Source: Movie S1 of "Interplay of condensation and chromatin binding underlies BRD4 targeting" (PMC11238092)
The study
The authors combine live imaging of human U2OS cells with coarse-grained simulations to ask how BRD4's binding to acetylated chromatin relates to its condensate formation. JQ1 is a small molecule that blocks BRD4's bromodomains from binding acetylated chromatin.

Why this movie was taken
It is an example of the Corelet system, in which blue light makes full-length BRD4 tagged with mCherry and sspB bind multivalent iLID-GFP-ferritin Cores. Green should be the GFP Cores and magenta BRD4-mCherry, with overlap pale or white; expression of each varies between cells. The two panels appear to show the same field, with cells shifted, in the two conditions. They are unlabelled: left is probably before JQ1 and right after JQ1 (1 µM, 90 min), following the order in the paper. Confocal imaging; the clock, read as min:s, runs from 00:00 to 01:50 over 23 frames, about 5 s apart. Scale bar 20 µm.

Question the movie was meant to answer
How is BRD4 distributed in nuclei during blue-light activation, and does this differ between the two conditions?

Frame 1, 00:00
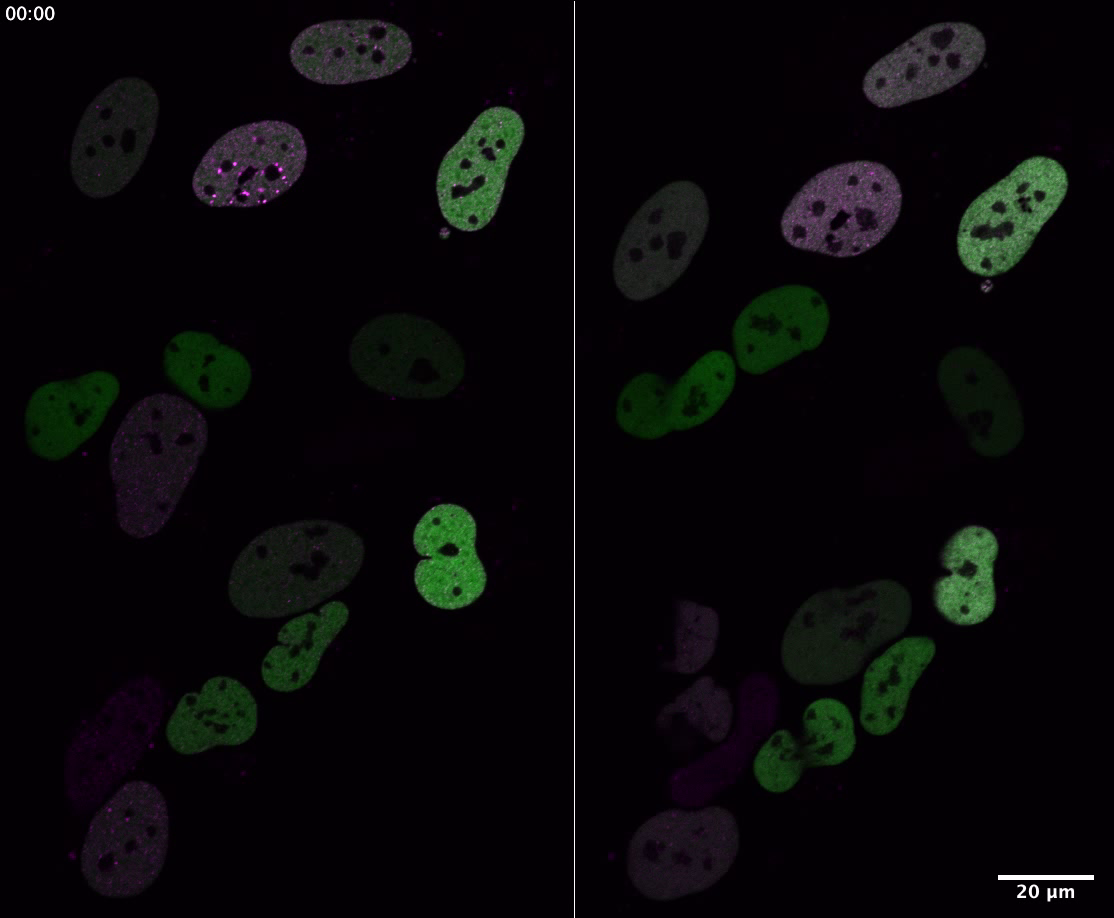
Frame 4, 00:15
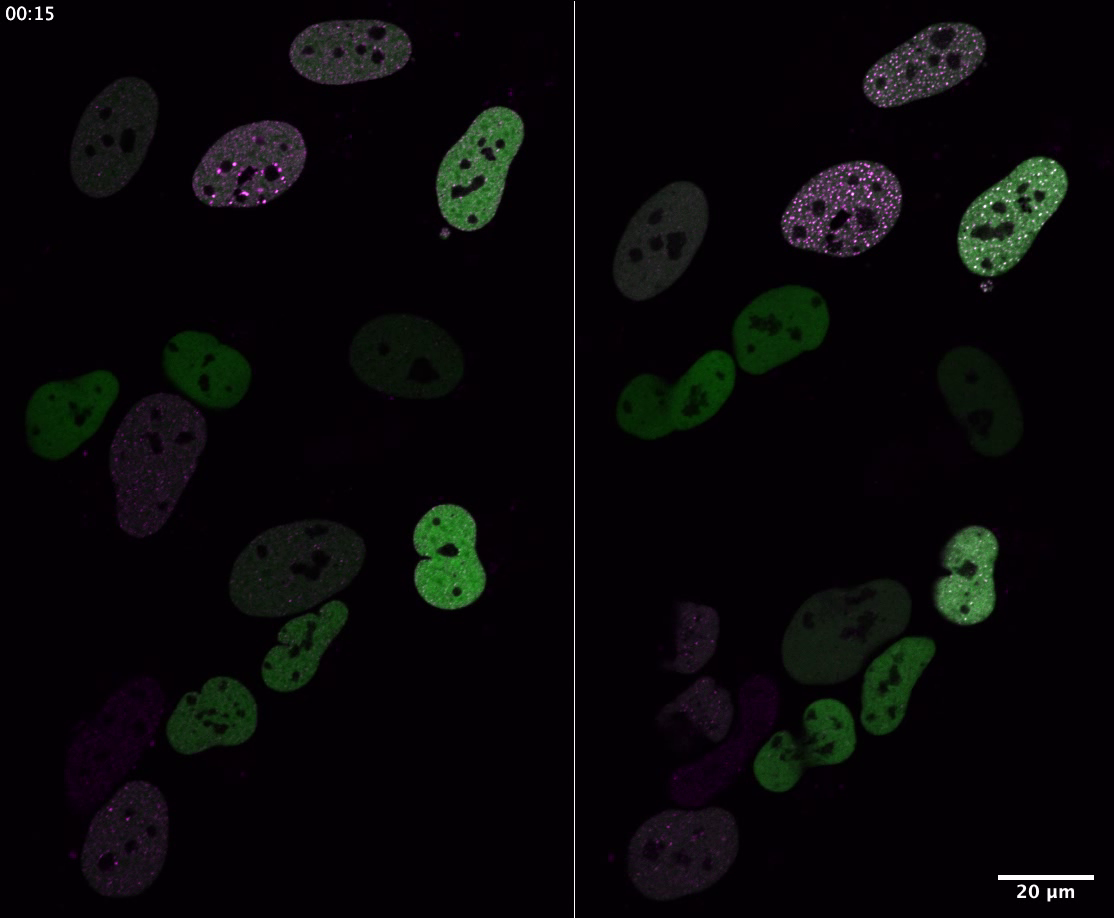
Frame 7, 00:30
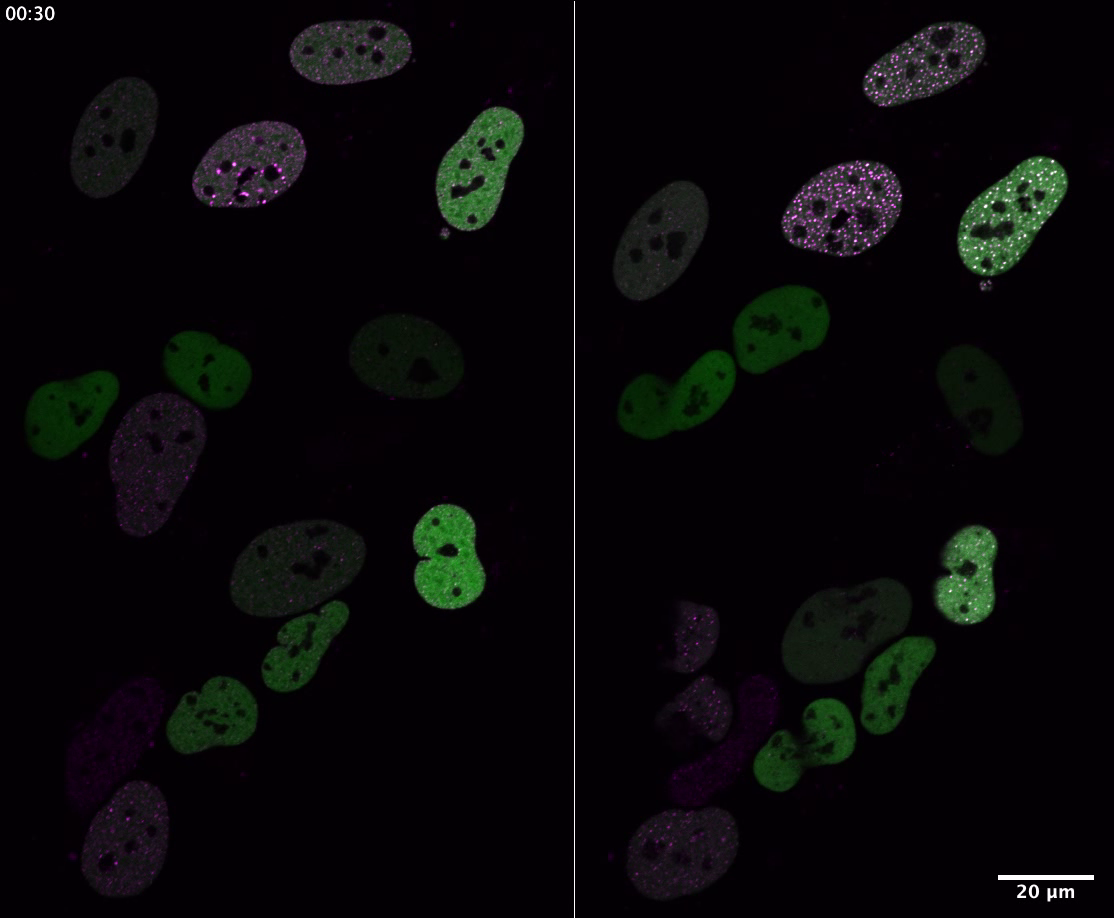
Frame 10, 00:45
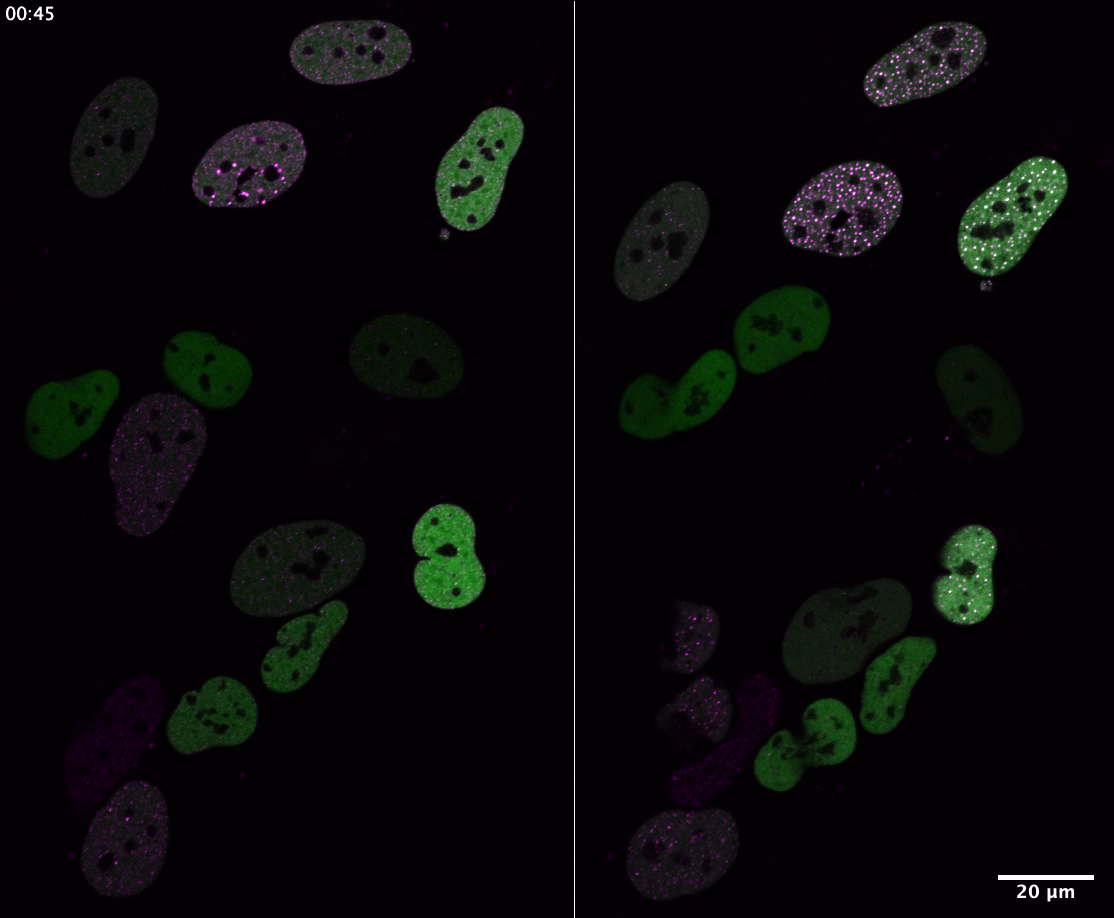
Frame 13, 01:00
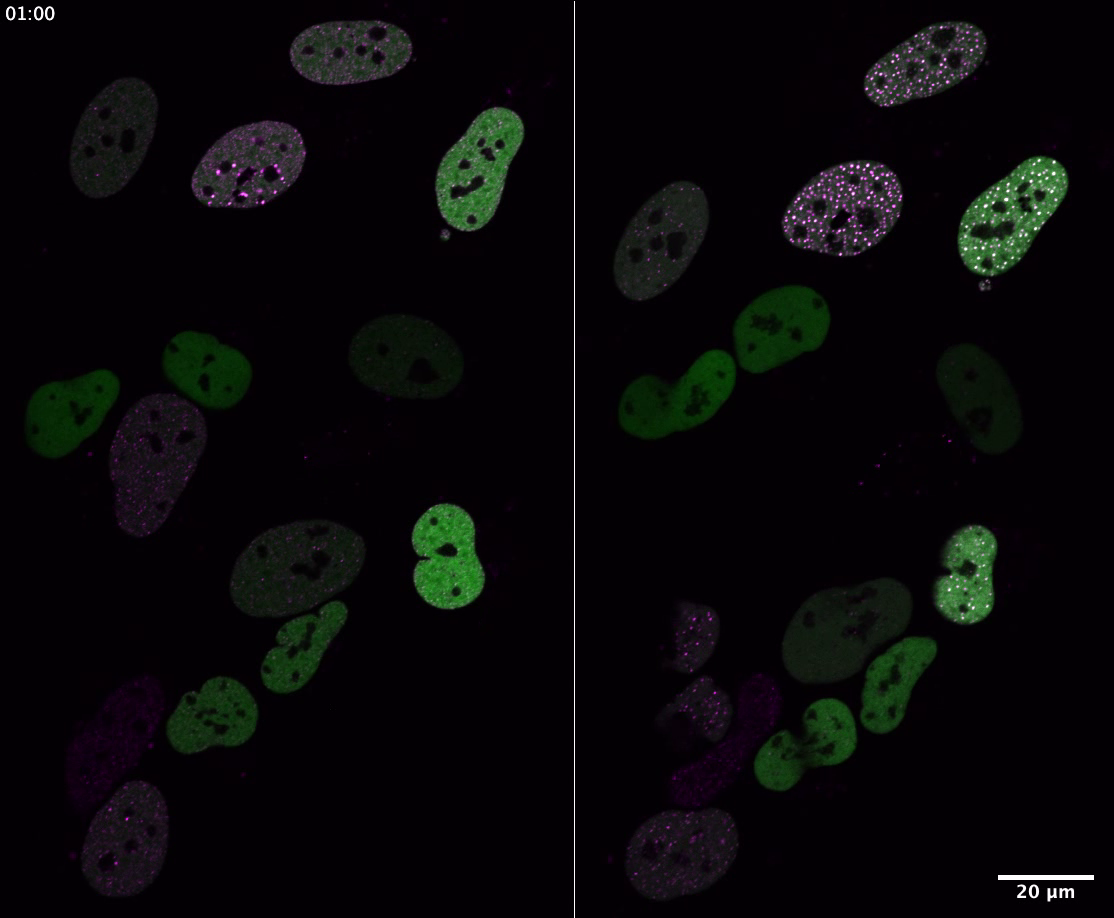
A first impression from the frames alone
Presumed JQ1 shifts light-driven BRD4 assembly in opposite directions depending on how much BRD4 a nucleus holds. Seen: before JQ1, nuclei with little BRD4 gain sparse mCherry specks in light, while their counterparts after JQ1 stay nearly smooth. BRD4-rich nuclei do the reverse: fine texture before, bright separate puncta after. Known: bromodomains bind acetylated histones, and JQ1 displaces them. Inference: multivalent acetylated chromatin may cluster BRD4 below the concentration it needs to condense off chromatin, yet soak up BRD4 and limit large bodies above that concentration. One interaction would then lower one threshold and hide another, with a crossover concentration. Focal plane and unmeasured absolute concentrations limit this.

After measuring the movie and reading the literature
Freed from chromatin, BRD4 clusters less or more
In one field, after a drug that frees BRD4 from chromatin, the nuclei with least BRD4 mostly lost their light-induced specks while the four richest formed larger, brighter ones; the authors' own supplementary drawing of this field shows both, and their paper explains most of it.

What cannot be tested comes first. This is one field with one drug addition, no vehicle-treated full-length control and no z-stack, so cause and mechanism are not shown by the movie. The order of panels is settled by Supplementary Fig. S2E, which draws the same field.

BRD4 holds acetylated histones through two bromodomains and condenses through a disordered tail. In ten nuclei followed across both panels, light-driven clumping after JQ1 is higher in 4 of 4 BRD4-rich nuclei (for example 0.210 to 0.388) and lower in 4 of 4 BRD4-poor nuclei, although only two of those, 0.224 to 0.088 and 0.196 to 0.123, stand clear of noise. Two intermediate nuclei are near equal. A threshold-free measure agrees. Nearly BRD4-free nuclei stay flat in light.

Other results limit this. The four rich nuclei became 26-55% brighter between recordings. BRD4 level still predicts the effect with this held constant (0.76, p=0.018), but the brightness rise nearly does too (0.67, p=0.05), and only two of four rich nuclei gain clearly more than their brightness did. After blurring, one of the four loses its excess.

The likeliest explanation is the paper's: chromatin lowers the threshold for clustering and seeds many small bodies, so JQ1 leaves poor nuclei below threshold and lets rich ones condense off chromatin. Consistent with it, nucleoplasm in 4 of 4 rich JQ1 nuclei dims more in light than before JQ1, and in 3 of 4 the final pattern resembles the starting one less than it did before JQ1. BRD4 without bromodomains is unaffected by JQ1 in the paper. The number of BRD4 per Core matters too: a Core-poor nucleus with little BRD4 still forms puncta after JQ1.

The paper already has most of this: clustering below the off-chromatin concentration, critical valence two against five, size-limited against fewer, larger condensates. S2E marks all four poor nuclei 'N' after JQ1 and fills the four rich ones with larger spots.

What remains is whether rich nuclei hold more condensed BRD4 in total after JQ1. The movie hints so; Fig. 2D and S2C say the average is lower; and on this movie the sign for 3 of 4 rich nuclei flips with an adaptive threshold. The soaking-up mechanism is therefore inference. The observation is real in this field, and its explanation is largely already in print.

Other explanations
1. BRD4 rose in rich nuclei between recordings (expression, or plane). For: 4 of 4 rich nuclei 26-55% brighter; two of the four lose their excess when divided by the rise. Against: bottom, with unchanged brightness, has a larger light-driven gain after JQ1 (+0.137 against +0.061), and poor nuclei change without brightness change. The divided cell's daughters, only 9-16% brighter than the mother, are clumpier (0.257, 0.293 against 0.215), though mitosis confounds this. Contributor 0.5; sole cause 0.1.
2. Re-packaging: the same or less material in larger, better resolved puncta. For: the paper's volumes, sub-resolution texture on the left, and the pink excess vanishing after 3-pixel blur. Against: 3 of 4 rich nuclei keep an excess of 1.32-1.50 after blur. For the rich half, about 0.45.
3. Re-illumination or time. Against: deltaN on the diagonal; no full-length vehicle control was found. 0.05.
4. Focus. Against: effects sort by brightness; cannot be excluded without z-stacks. 0.05.
5. Compression/scaling: plausible for dim and gD, not for grey2, gC or the rich four. 0.05 for the whole finding.

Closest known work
PMC11238092 (source, opened): same field, same threshold shift, size-limited against larger condensates. Left over: an increase in total condensed BRD4 in rich nuclei, which it draws in S2E but does not state and which its averages contradict.
PMC9300671 (passages opened): simulated chromatin-binding proteins; in one regime droplets need the polymer and droplet density rather than size varies with protein amount; HP1 named as similar. No JQ1, no matched cells.
PMC12254321 (passages opened): TSA-homogenised chromatin gives smaller light-induced condensates; a mechanical effect, not bromodomain binding.
PMC13643503 (abstract opening only): size control of BRD4 hubs by active field theory.

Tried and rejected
Two early segmentations merged or lost nuclei and one script printed no numbers. Relative speck counts rejected for dim nuclei: nearly BRD4-free nuclei score as many. Paper-style spot volume rejected as evidence either way: IsoData reverses 3 of 4 rich nuclei, and low fixed thresholds merge spots. At threshold 20, spot number falls in 4 of 4 rich nuclei while area rises, so 'more puncta' is not claimed. Red/green ratio alone (rho 0.07) and BRD4 level alone (dmag against gC) both rejected as complete predictors. Brightness rise rejected as sole, not as contributing, cause.

